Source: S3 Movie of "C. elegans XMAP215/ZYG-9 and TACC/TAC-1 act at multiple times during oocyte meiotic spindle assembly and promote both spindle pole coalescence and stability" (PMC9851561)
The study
The authors use fast-acting temperature-sensitive alleles of zyg-9 (XMAP215) and tac-1 (TACC), regulators of microtubule stability, and shift the temperature during live imaging to ask when these proteins are needed in oocyte meiosis, which has no centrosomes.

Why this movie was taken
It is the control for the warming experiments. One oocyte without the mutations is filmed in meiosis I inside an immobilised whole worm and shifted from 15°C to 26°C at the multipolar stage, before the spindle is bipolar. GFP::TBB-2 (β-tubulin) marks microtubules and mCherry::H2B (histone) marks chromosomes; the caption does not give colours, but cyan appears to be the GFP and magenta the mCherry. The orange sphere is an added label for the upshift, not a biological structure. Single panel, Imaris rendering of spinning disk z-stacks (1 µm steps, 20 µm deep), one every 10 s, played at 10 frames per second; no clock. Scale bar 1 µm.

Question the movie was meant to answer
How do microtubules and chromosomes behave through meiosis I in a control oocyte, and does the temperature upshift itself change this?

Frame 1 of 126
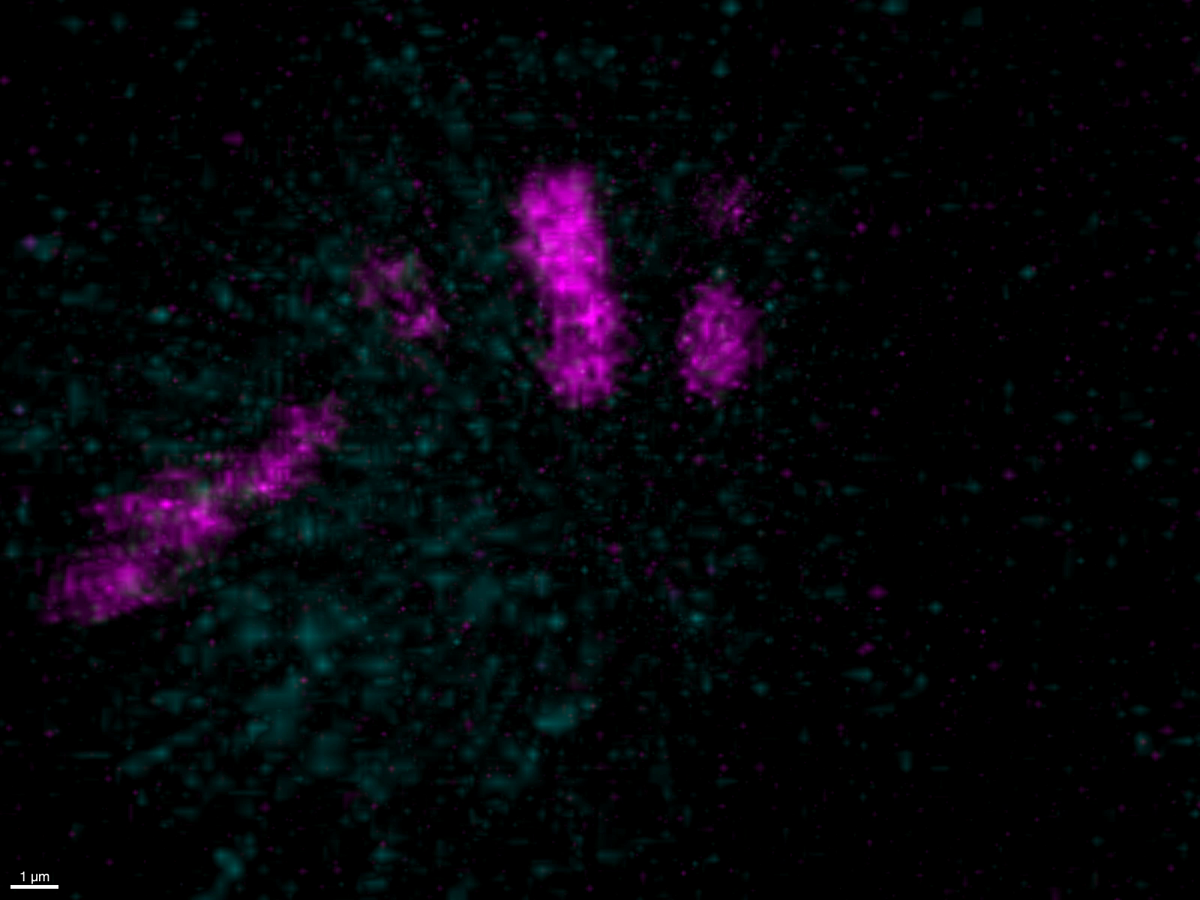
This is a C. elegans oocyte in meiosis I, where six bivalents (paired homologs held together by crossovers) must be separated by a spindle built without centrosomes. In work on these oocytes, microtubules appear around the chromosomes once the nuclear envelope breaks down, form a cage-like network, gather into several poles and then coalesce into two. The bivalents align, the spindle shortens and rotates against the cortex, and one chromosome set goes to a polar body. ZYG-9 and TAC-1 normally help regulate microtubule stability during this process. Here both are intact, so the shift from 15°C to 26°C at the multipolar stage tests whether warming alone disturbs assembly.

The oocyte has not yet built a recognisable spindle. GFP::TBB-2 is weak and scattered, with no bundles or poles around the chromatin, so most tubulin is probably unpolymerised or in sparse microtubules. mCherry::H2B shows several condensed, well-separated masses, not an aligned plate. These are probably bivalents around the time of envelope breakdown. The longest span roughly 5 to 7 µm, large for single bivalents, so they may be neighbours overlapping in projection. I cannot count six, and this frame does not show whether the envelope is intact. The upshift label is absent, so the cell is presumably still at 15°C.

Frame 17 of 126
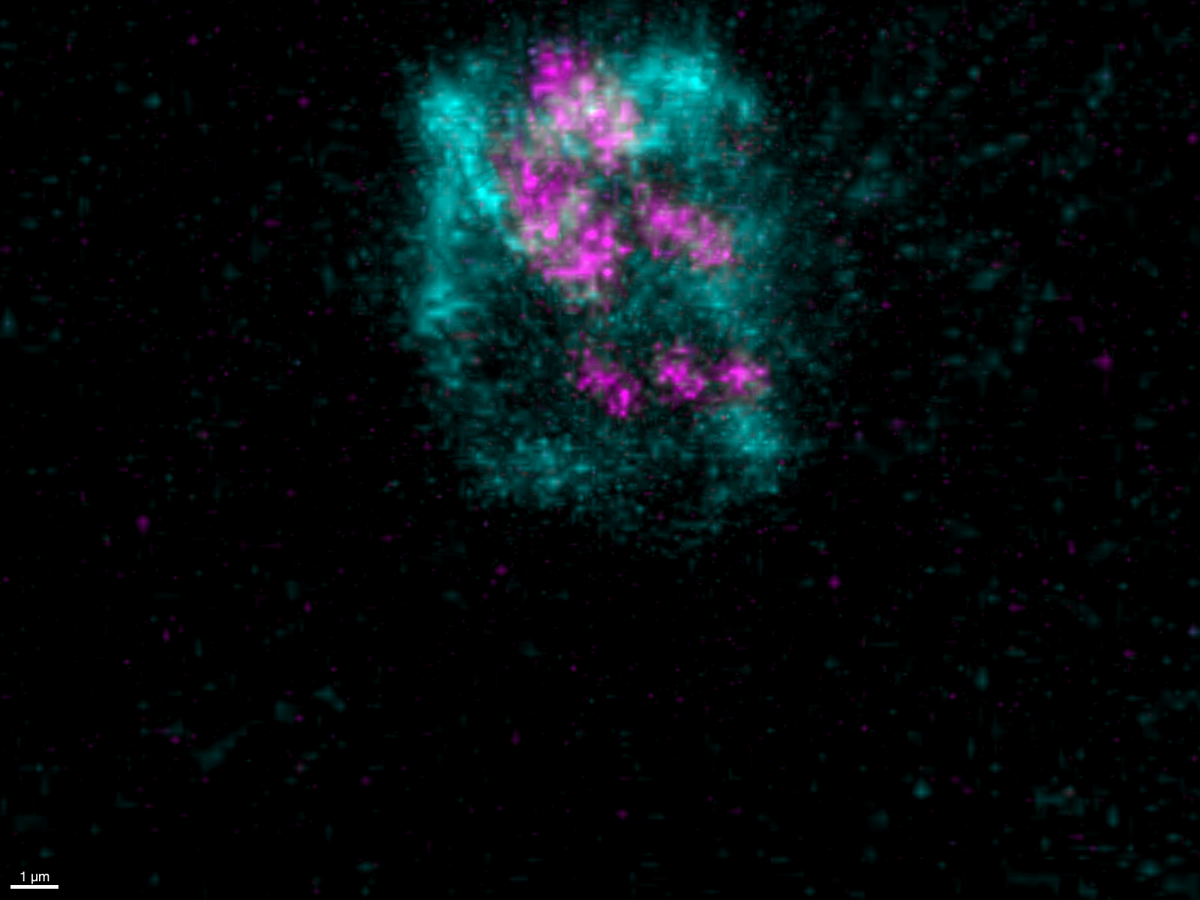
The oocyte is now building its acentrosomal spindle, assembling microtubules into a cage around the bivalents. GFP::TBB-2 stayed diffuse for about the first minute, then formed patches beside the chromosome group by about 80 s. Thick bundles followed within 30 s, and by 160 s a network roughly 8 by 10 µm enclosed the chromosomes. This sudden onset fits envelope breakdown letting tubulin and assembly factors into the nuclear space, though the envelope is unlabelled. Bundles gather mainly around the group rather than coating each bivalent, as expected of a cage; in other work, the kinesins KLP-15/16 organise such bundles.

Midway, mCherry::H2B resolved six masses, matching six bivalents and supporting overlap as the reason for the long shapes earlier. They now sit closer together but unaligned, probably drawn inward as the network contracts. Brighter tubulin at the cage's corners may be early poles. With no upshift label, this assembly presumably occurred at 15°C.

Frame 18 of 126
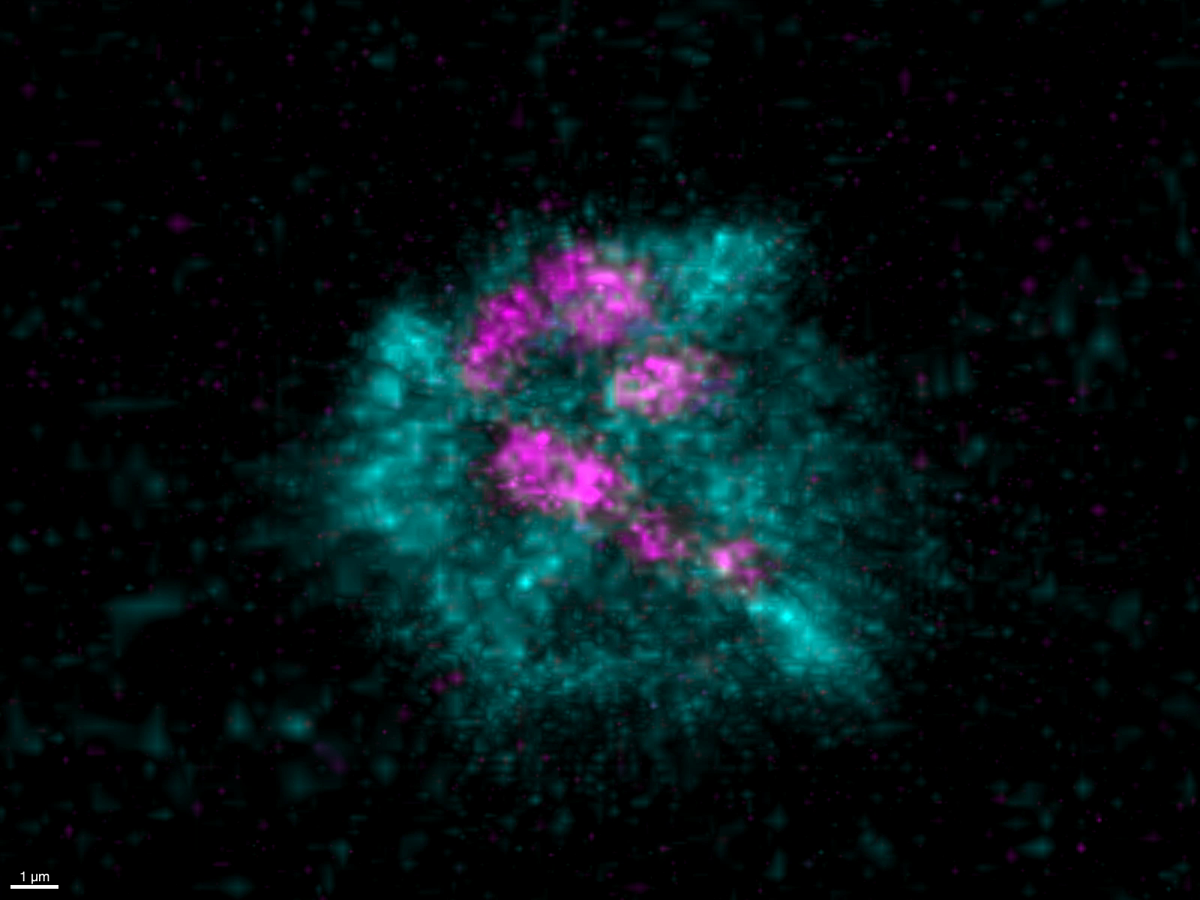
The oocyte keeps the same early multipolar cage, with little sign that assembly advanced in these 10 s. The bivalents and surrounding microtubules shifted together by roughly 3 to 4 µm, and their layout is largely preserved: several bivalents still lie on one side, with a trail of smaller masses leading toward a tubulin-rich corner. Coordinated displacement of cage and chromosomes points to movement of the worm, oocyte or imaged volume, perhaps with some tilt, rather than chromosomes being pulled through the spindle.

GFP::TBB-2 now spans about 11 by 10 µm, so my earlier 8 by 10 µm probably underestimated a cage partly cut off or seen from another angle, and the apparent widening need not be growth. Tubulin remains concentrated in at least three peripheral regions, supporting several nascent poles; the elongated one beside the trailing bivalents looks most distinct. The bivalents remain unaligned, and no upshift label is visible, so nothing here can be attributed to warming.

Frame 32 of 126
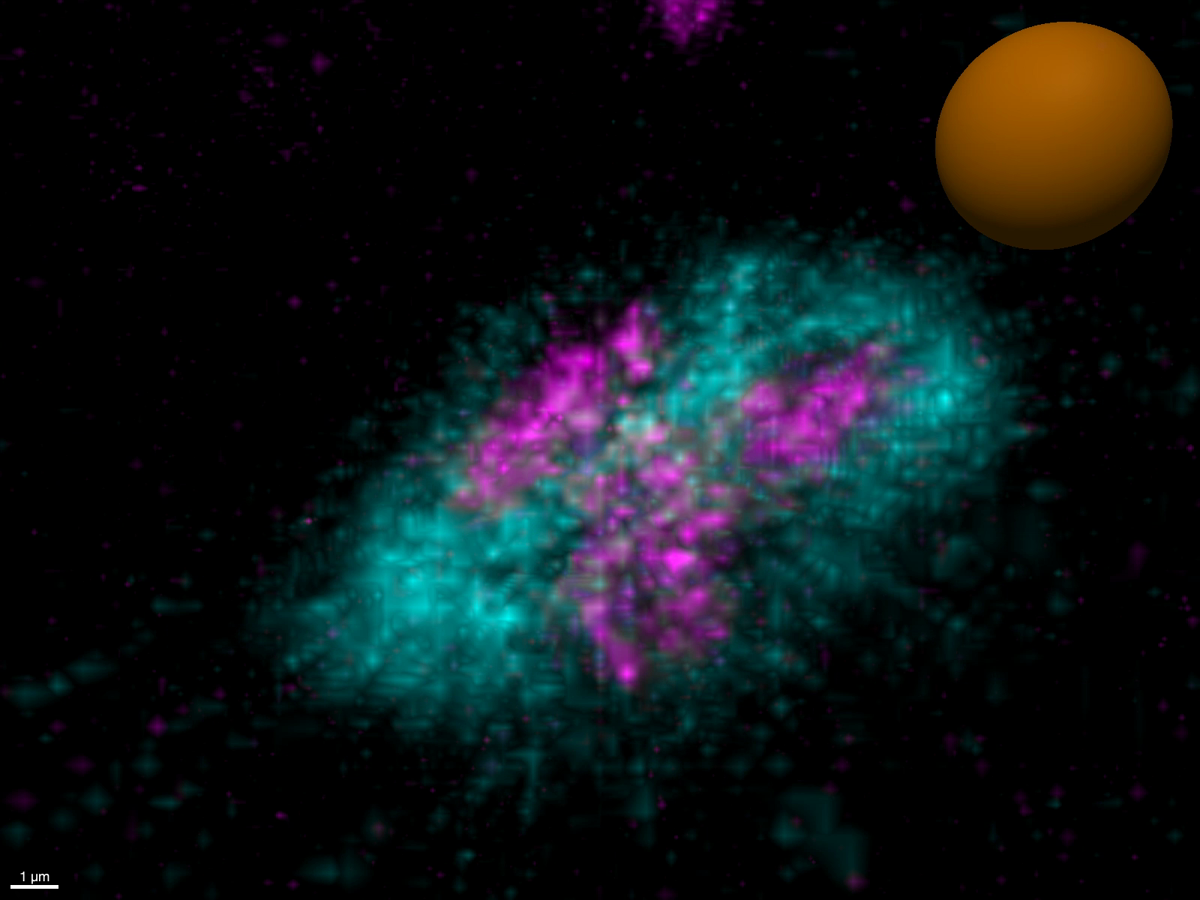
The oocyte is reorganising its multipolar cage, and its microtubules are partway to bipolarity: one end has gathered into a single focus while the other is still forked. Up to about 220 s, GFP::TBB-2 marked at least three peripheral foci. The upshift label appears at 250 s, when the network was broad and finely fibrous. By 290 s, two tapering bundles on one side faced a narrower opposite end. By 310 s that paired side has become one concentrated pole, joined by a central bundle to two diverging arms at the far end, along an axis of roughly 16 µm. The spindle is thus closer to three-poled than bipolar. Neighbouring poles are probably coalescing as motors and crosslinkers slide and bundle microtubules, although changing orientation makes individual poles hard to follow.

The bivalents are not yet aligned: one mCherry::H2B mass lies well toward the forked end, among its arms, and the others nearer the middle. A bivalent held there may keep the two arms apart, but that is a guess. Spindle microtubules clearly persist through the first minute of labelled warming, so no collapse is evident, but any effect on assembly speed cannot be separated from normal progression. The distant histone signal is probably another nucleus.

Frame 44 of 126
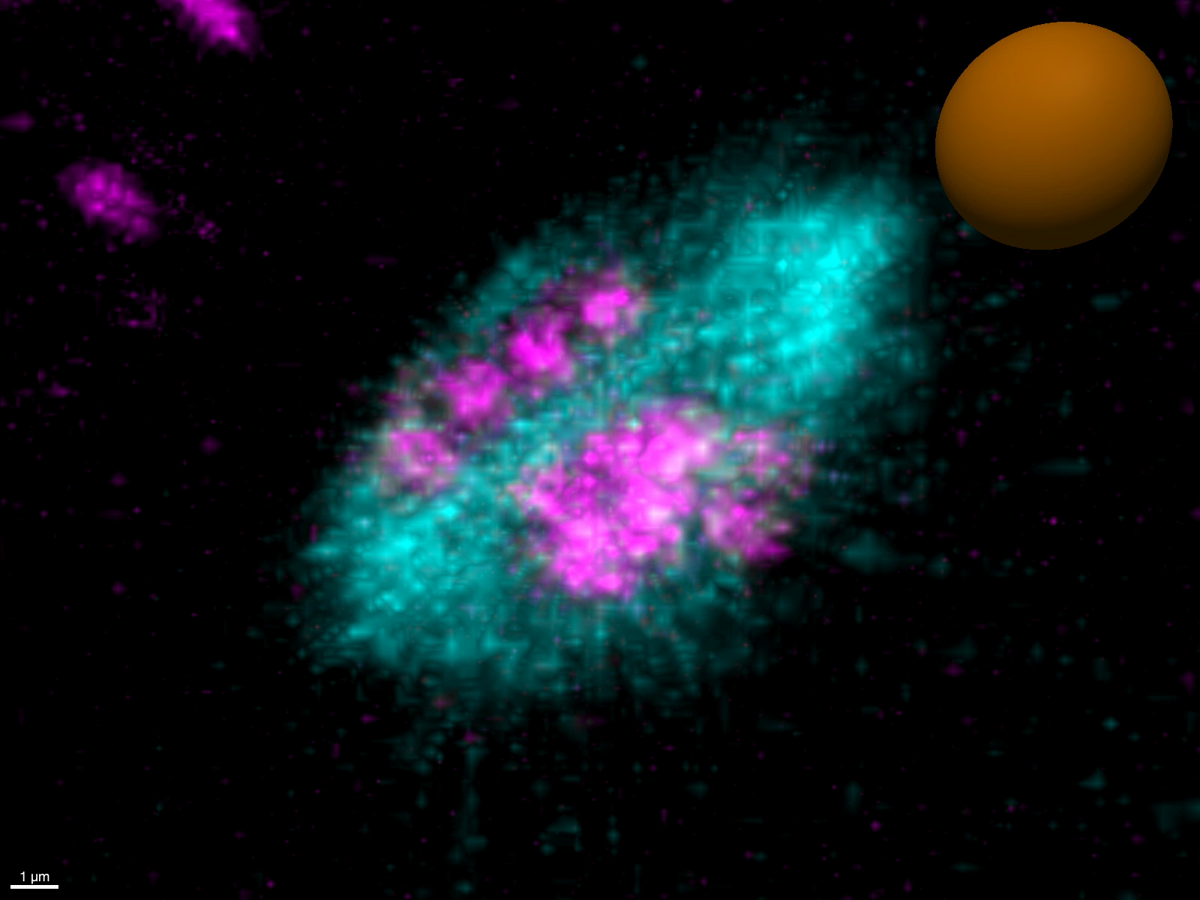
The oocyte is completing bipolar organisation by closing the forked end of its spindle, and it is drawing in a stray bivalent. GFP::TBB-2 at that end still ran in two separate arms until about 330-340 s, one of them alongside the outlying bivalent. The arms met in a single band at about 350 s and formed one pole by 360-370 s, which became compact and bright by 390 s. This looks like the last pole coalescence, probably driven by motors and crosslinkers, though rotation in depth could bring two arms into line. The opposite pole remains broader. The spindle is still about 15 µm long, so it has not begun to shorten.

The outlying bivalent lay at the spindle's edge at 350 s, then approached the others over the next minute or so, consistent with early congression. Alignment is incomplete: one cluster lies opposite a row of four small mCherry::H2B masses parallel to the spindle axis. These may be the paired lobes of two bivalents turning their homologs toward opposite poles, staggered rather than on a plate.

Nearly three minutes into labelled warming, assembly is still advancing, so the upshift alone does not block it here.

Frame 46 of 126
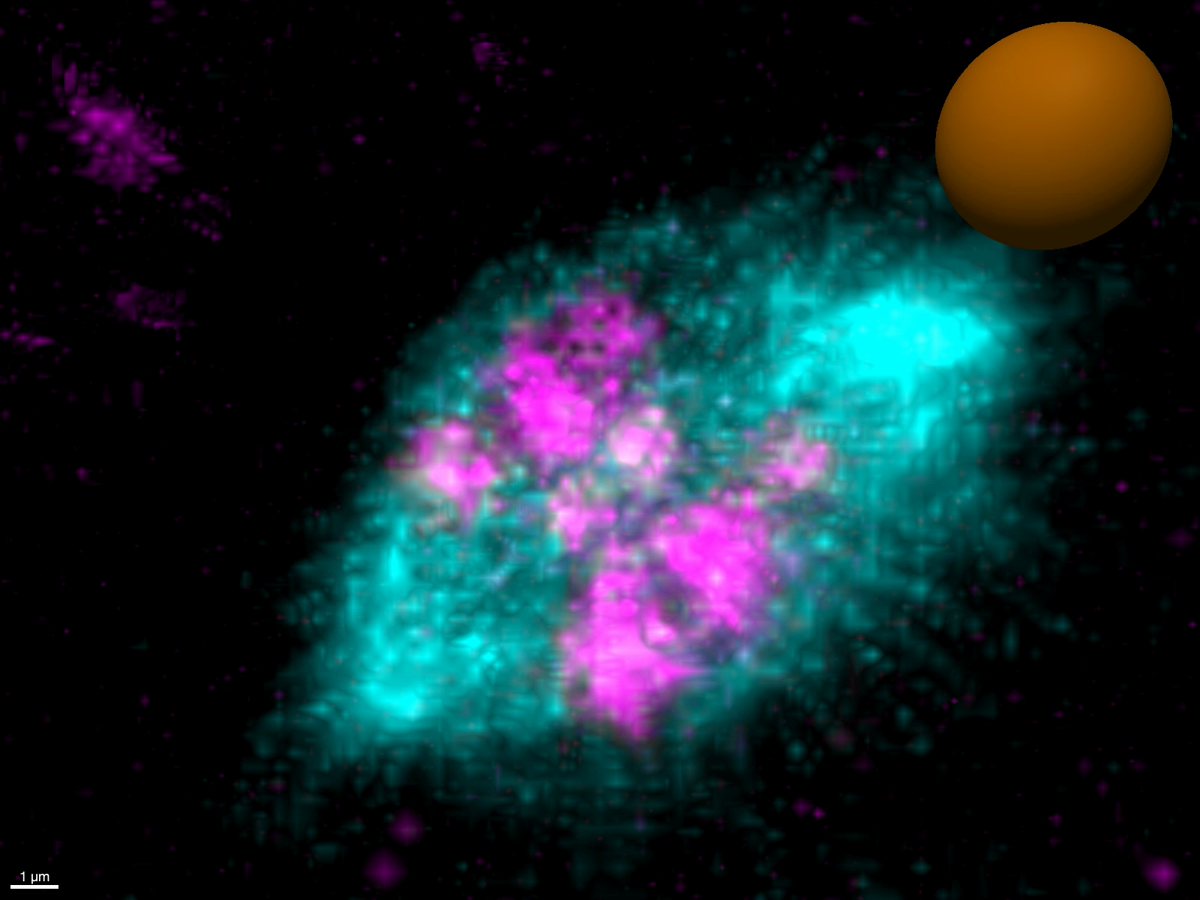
The oocyte has a clearer bipolar spindle, with the bivalents held between two concentrated poles but not yet on a tight plate. GFP::TBB-2 at the end that had stayed broad gathers into a brighter focus within 10 s, and the opposite pole becomes brighter still by 20 s. This is consistent with continued pole focusing, probably by motors and crosslinkers gathering microtubule ends.

The spindle now spans about 18 µm instead of 15 µm, but its width and the spread of chromatin grew too. Tilt or movement in depth is therefore likelier than true elongation, and it could account for some of the brightening.

mCherry::H2B now forms a loose, irregular band across the spindle's middle, with small masses still offset toward either pole. The earlier row of four lost its regular spacing as its middle masses merged in projection, which weakens my reading of it as two bivalents with paired lobes. There is no sign of homolog separation, and the bipolar organisation persists under warming.

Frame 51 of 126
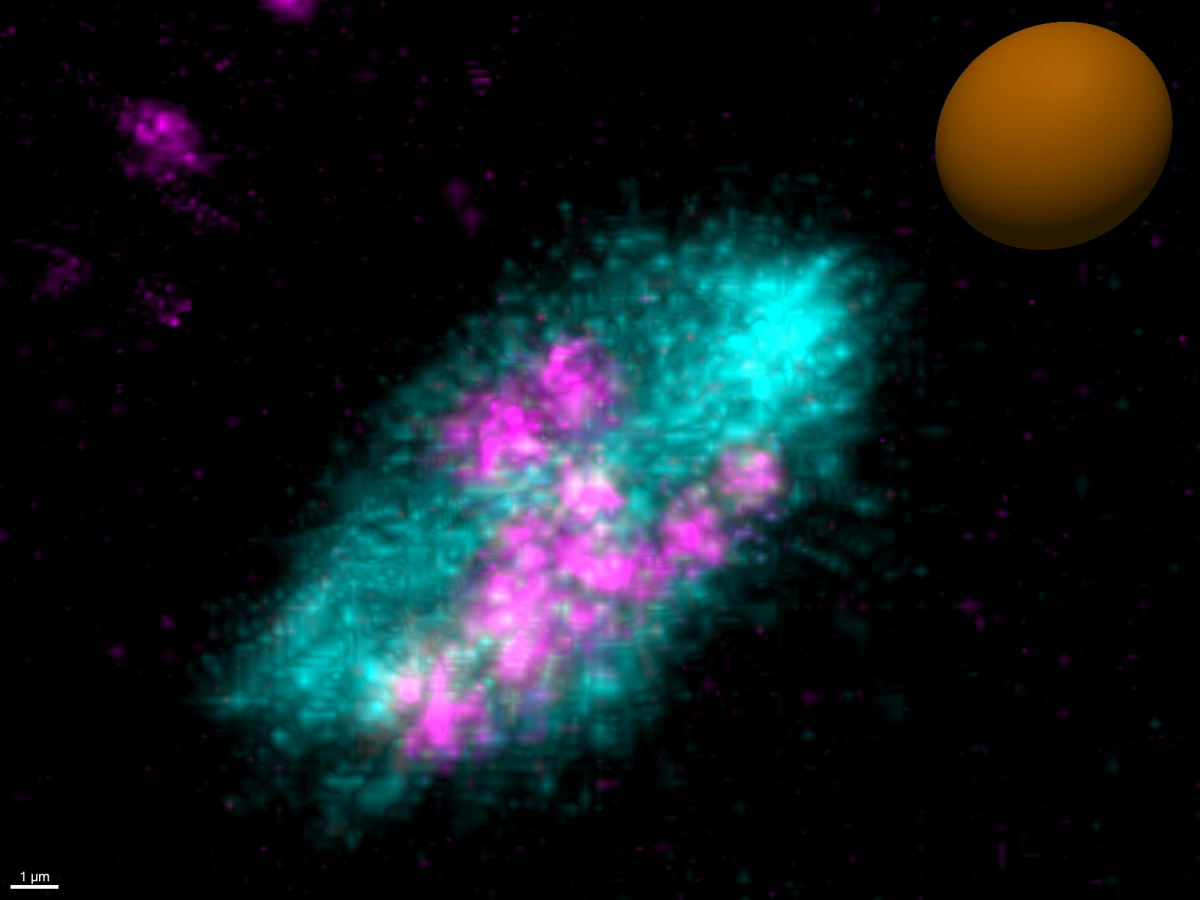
The oocyte keeps a bipolar spindle, but its bivalents are still congressing and have not settled on a plate. Over 50 s the GFP::TBB-2 array narrows from roughly 10 to 7-8 µm while staying about 17 µm long. Lateral bundling of microtubules could produce this, but so could a spindle rolling about its long axis, and the chromosome layout changes along with it.

Most of the mCherry::H2B now forms an irregular row about 8 µm long, running nearly parallel to the spindle axis along one side, with a pair of masses still on the other. One mass began to stand apart from the main cluster at about 480 s and now lies near the less focused pole. The central band I described earlier was therefore at best a transient view. The chromatin has not split into two opposing sets, so this is not anaphase.

Tubulin at the brighter pole dimmed within 10 s and later recovered, while the other pole became more diffuse, so my earlier claim of rapid pole focusing was too strong. About four minutes into labelled warming, bipolarity holds.

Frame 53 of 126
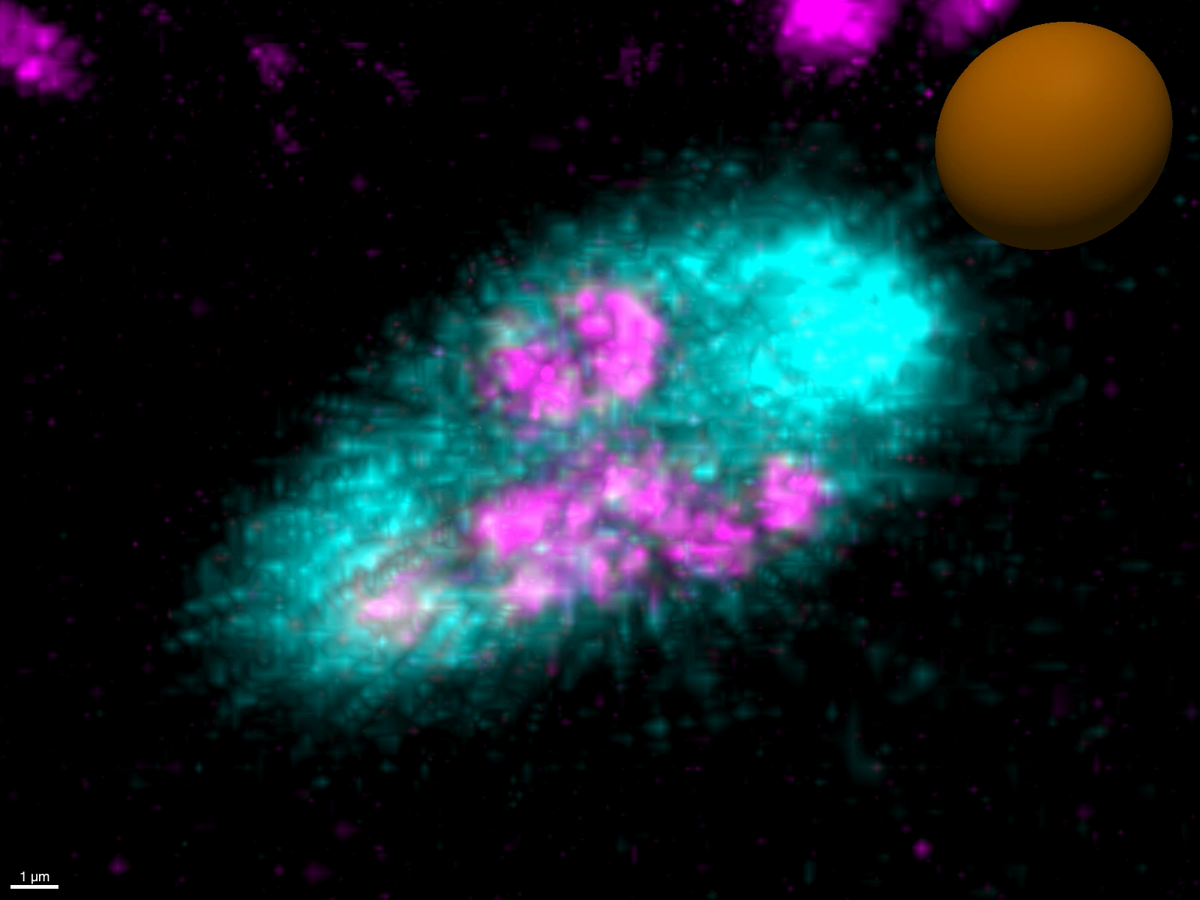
The oocyte holds its bipolar spindle over these 20 s while the bivalents remain uncongressed. The spindle keeps its length of about 17 µm, so it shows no shortening. Its axis turns by roughly 15°, almost all in the last 10 s. Histone signal from outside the spindle shifts and enters the field at the same time, so movement of the worm or oocyte is likelier than the cortical spindle rotation that comes later in meiosis I.

GFP::TBB-2 brightens sharply at the already stronger pole in that same step, and the other pole brightens more modestly. Microtubules may be gathering there, but the earlier rise and fall makes a change in depth or tilt just as plausible.

mCherry::H2B keeps its layout: a pair on one side, an irregular row on the other, and one mass still near the weaker pole, now overlapped by tubulin. That persistence through the turn supports a genuinely lagging bivalent, probably still awaiting congression. More than four minutes into labelled warming, the spindle remains intact.

